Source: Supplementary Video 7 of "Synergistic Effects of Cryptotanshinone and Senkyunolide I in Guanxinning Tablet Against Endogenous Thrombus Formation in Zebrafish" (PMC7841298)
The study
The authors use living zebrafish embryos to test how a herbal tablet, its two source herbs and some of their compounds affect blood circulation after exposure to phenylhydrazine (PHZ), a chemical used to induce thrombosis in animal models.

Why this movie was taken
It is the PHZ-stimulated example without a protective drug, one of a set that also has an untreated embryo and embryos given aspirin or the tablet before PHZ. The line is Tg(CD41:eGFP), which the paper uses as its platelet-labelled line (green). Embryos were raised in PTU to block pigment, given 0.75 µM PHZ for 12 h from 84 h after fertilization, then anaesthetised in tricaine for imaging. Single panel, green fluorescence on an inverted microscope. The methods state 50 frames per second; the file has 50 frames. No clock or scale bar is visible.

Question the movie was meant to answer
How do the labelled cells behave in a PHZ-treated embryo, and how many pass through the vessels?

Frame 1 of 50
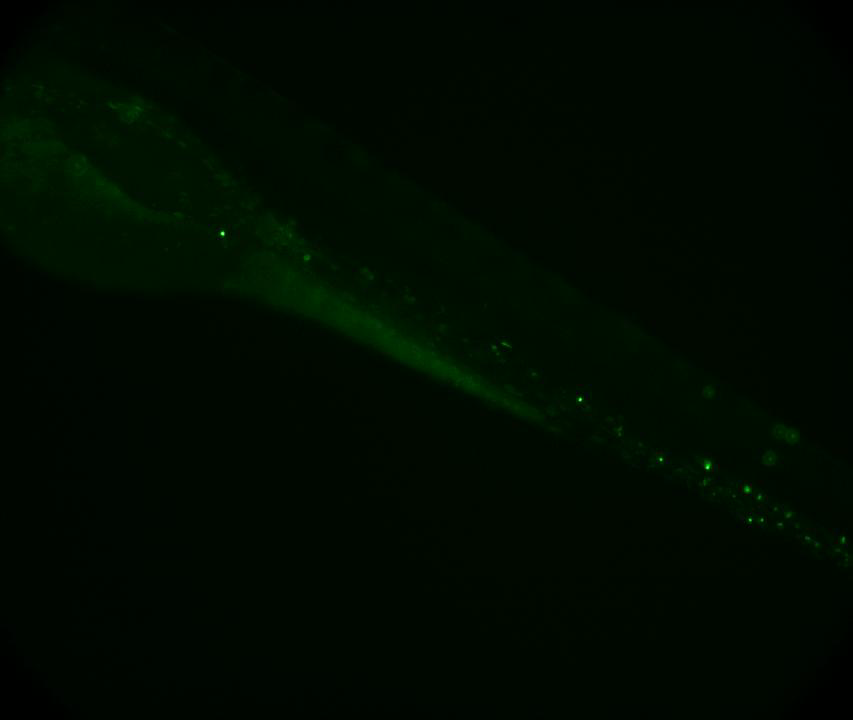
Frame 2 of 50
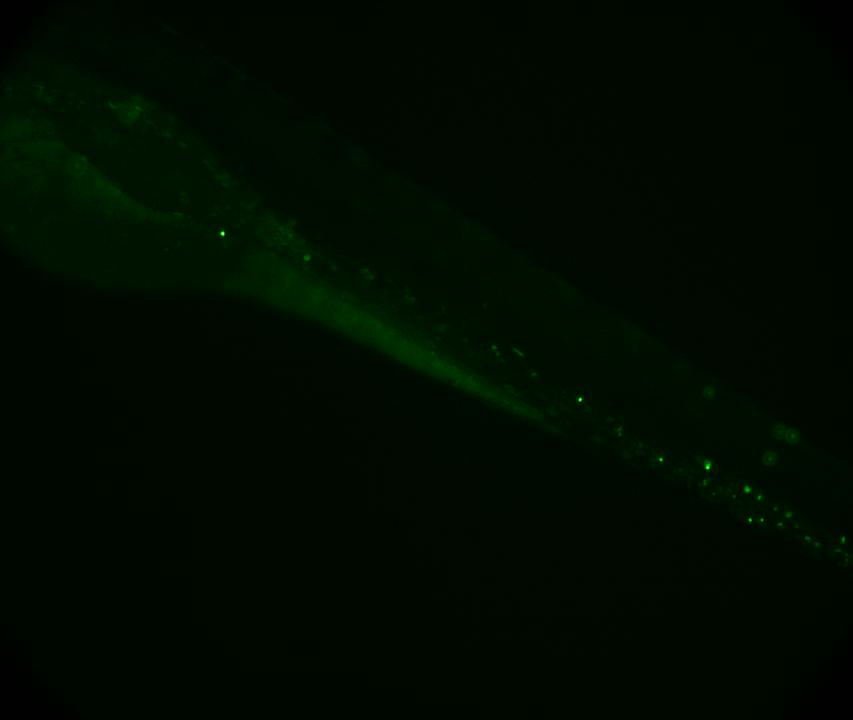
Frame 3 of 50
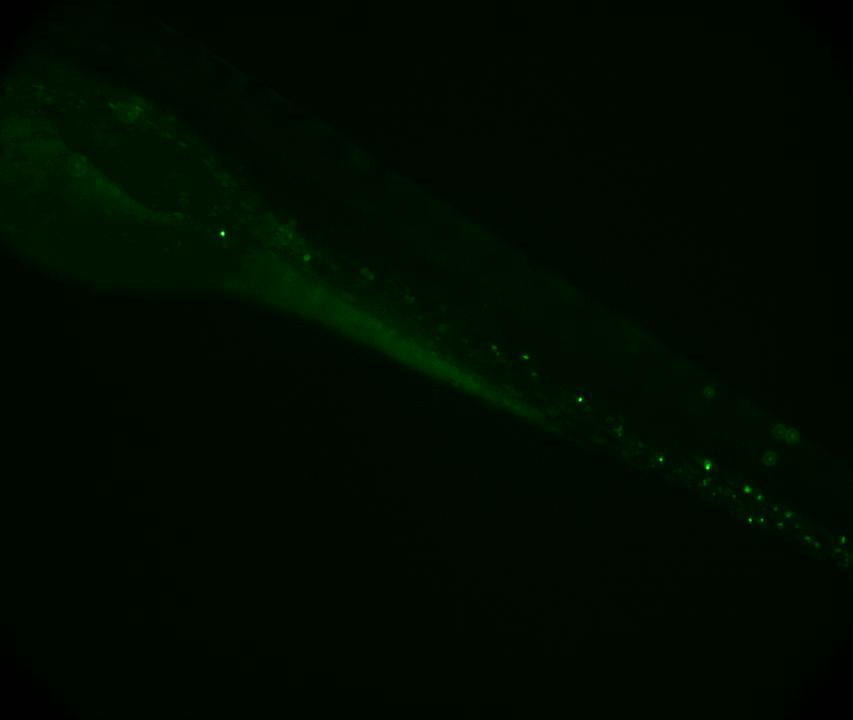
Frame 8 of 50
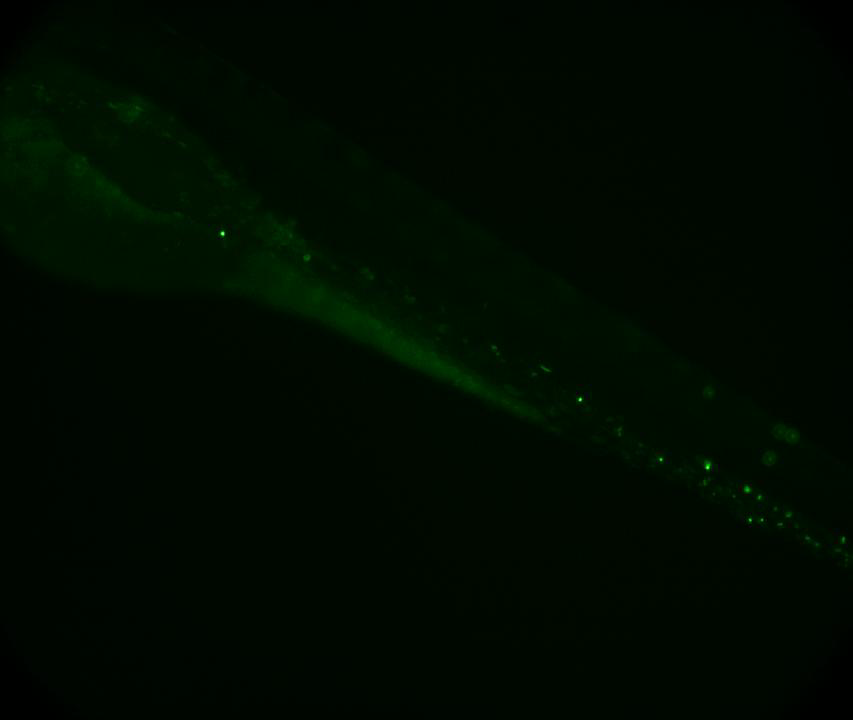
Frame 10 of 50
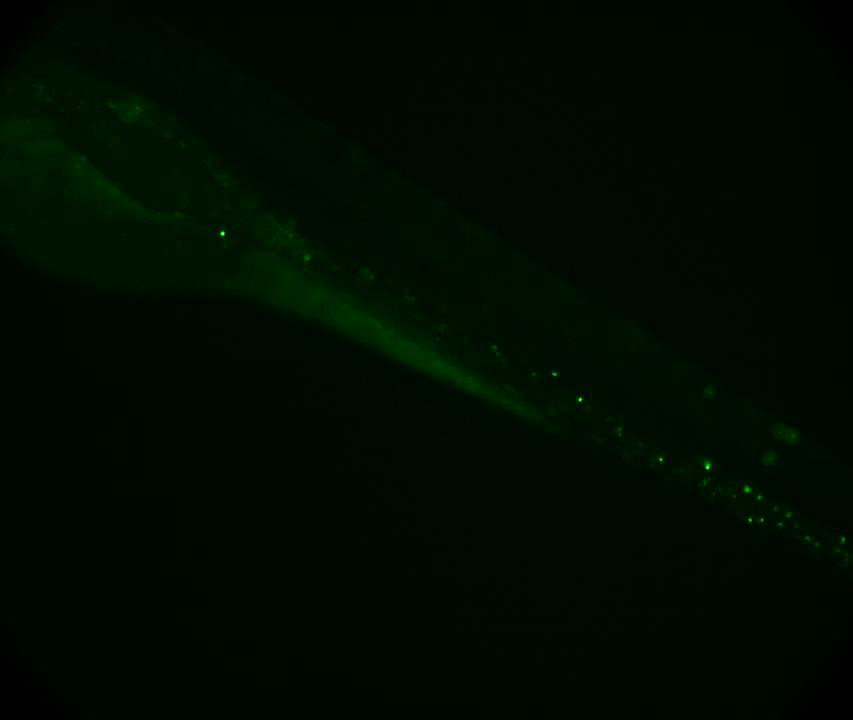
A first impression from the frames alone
The probable aorta is the slowest leg of the loop: the same cell moves faster in the small branches and in the return vein. Seen: averaged over frames 1-14, the cell's tailward progress per frame is roughly half its headward progress per frame in frames 41-50. Its steps in the branches (for example 16-17 and 33-37) are also longer than its mean aortic step. Known: trunk arterial flow in larvae is normally at least as fast as venous flow, and cells near a vessel wall move slowly. Inference: the cell was probably not sampling mean aortic flow. It may have been rolling or sliding along the dorsal wall, with brief catches on PHZ-injured endothelium, or riding a slow near-wall layer. Either would also place it to be skimmed into a dorsal branch. Weak aortic throughput alone is a poorer explanation, because the branch and vein downstream carry the same cell faster. Using one cell as its own control avoids the frame-rate and brightness problems of comparing fish. The notes contrast steadiness between legs but not this reversal of mean speed.

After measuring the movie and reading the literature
Aorta stalls between heartbeats; the vein keeps flowing
In one drug-treated zebrafish embryo, a single labelled blood cell advanced down the trunk artery in short surges with stops between them, so its average speed there was about half its speed in the return vein; weak, interrupted arterial flow explains this better than sticking to the wall, but no test here separates the two directly.

One CD41 cell makes a circuit in this PHZ-treated embryo: tailward in the aorta, up a branch, headward dorsally, down another branch and headward in the vein. The first reader was right about speed: 5.4 px/frame in the aorta against 9-12 in later legs and 9.2 in the vein. This is one cell in one fish.

The average hides the pattern. The cell surges to 15 px/frame twice, six frames apart, and stops within measurement jitter after each. Its aortic peak exceeds its venous peak. The rhythm continues, less cleanly, in the branches, while the vein is nearly steady. Heart timing argues against chance catches. One observation goes the other way: the third surge is weak and ends in an off-beat stop at the branch mouth.

Aortic cells in three other CD41 movies surge with a similar period but keep moving: 0 of 99 steps at or below 3 px, in ten segments cut before branch entry, against 5 of 13 here. Their arteries are mostly as fast as or faster than their veins, although one venous track in the untreated fish beats one aortic track. Longer stops, 7-15 steps, occur in videos 6 and 8, mostly at or in branches and also in the untreated fish, so catching at branch mouths is not a PHZ effect.

A second PHZ fish, with labelled red cells, gives independent support. Its arterial speed falls from 6.6 to about 1.3 px/frame along the trunk, below the roughly matched venous 2.1 distally. So red cells too can be slower in artery than in vein. They creep rather than stop there. Its tail holds bright static cells, and Fig. 1C marks such aggregates in a PHZ fish, but faint tail signal means complete blockage is not shown.

The best reading is weak arterial flow interrupted between beats (about 65%). Obstruction downstream is plausible (about 40%) but untested in this fish, as are cardiac output, lumen position and adhesion. A slow wall layer or beat-gated catching remains possible. The reader preferred a wall layer or rolling and ranked weak aortic throughput below them, because branch and vein are faster. That argument fails: vessel calibres differ, and an aorta feeding only its last branches must slow.

The paper reports counts, not speeds, in the figures and passages opened. Aortic minima below zero under high resistance are known, as is PHZ slowing of caudal venous flow. What remains new is small: one cell compared across legs after PHZ. The stated 50 frames per second would imply 8.3 beats per second and is probably wrong.

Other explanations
A. Slow near-wall layer without adhesion, about 18% as main cause. For: low peak speed, later entry into a dorsal branch. Against: video 8 aortic cells that went on to branches ran at about 12-14 px/frame (2 tracks). Path straight within 0.5 px and 17-18 px from the venous path, but this does not give lumen position.
B. Rolling or brief catches, about 8%. For: the off-beat stop at frames 14-15; beat-gated slip and stick is not excluded; long stops of CD41 cells do occur (below). Against: the two main stops keep the beat, last two steps each, and restart on the next surge. The same run test on CD41 movies 6, 8 and 9 finds stops of 7-15 steps in videos 6 and 8, mostly at or in branches (one is in a venous vessel), including the untreated fish; none in video 9. Stops at branch mouths are therefore not specific to PHZ.
C. Low cardiac output alone: compatible with the best explanation and not separated from obstruction. Venous speed here (9.1) is close to the aspirin (9.4) and tablet (8.7-11 net) fish, which speaks weakly against it; the untreated vein is faster (11-17).
D. Wrong vessel identity or sampling artefact, about 5%. Against: tailward, surging, dorsal to the headward vessel, feeds a dorsal branch; streaks agree with steps.
Remainder, about 4%: unknown.

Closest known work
Nearest: PMC1955438 (opened, passages), laser-scanning velocimetry in zebrafish aorta. Same: arterial speed within each beat, minimum below zero under high resistance. Differs: no PHZ in the passages read, no artery-versus-vein comparison in one cell.
PMC7164150 (opened, passages): PHZ makes caudal vein flow slow and discontinuous, with aggregation. Differs: vein only.
PMC11509512 (opened, passages): arachidonic-acid thrombosis lowers caudal artery speed and heart rate. Differs: inducer, no single cell.
PMC2664803 (opened, passages): caudal blood cells move fast and slow with the heartbeat. Differs: no arrest shown, no PHZ.
PMC10721208 (opened, passages): pulsatile trunk network model, less pulsatile vein. Differs: model.
Left as new: one cell in a PHZ fish measured through artery, branch and vein, with artery/vein about 0.6 and stops between surges. Eight searches; no listed hit reports this.

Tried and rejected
Tissue motion at the same period: no clear signal; the few pixels are compression blocks. Independent heart period: weak peak at 5.0 frames in video 2, 2.75 in video 1 (other frame rate or alias), so neither confirms the 6-frame beat here. Video 1 kymographs: probably aliased, vessel uncertain. Video 2 frame-wise pulsatility: too noisy. First tracking script failed and was rewritten. Some video 9 tracks jump between cells; its vessel names rest on direction and pulsatility. Two early video 8 tracks and one video 6 track at branch mouths were left out of the 99 aortic steps; they contain stops.

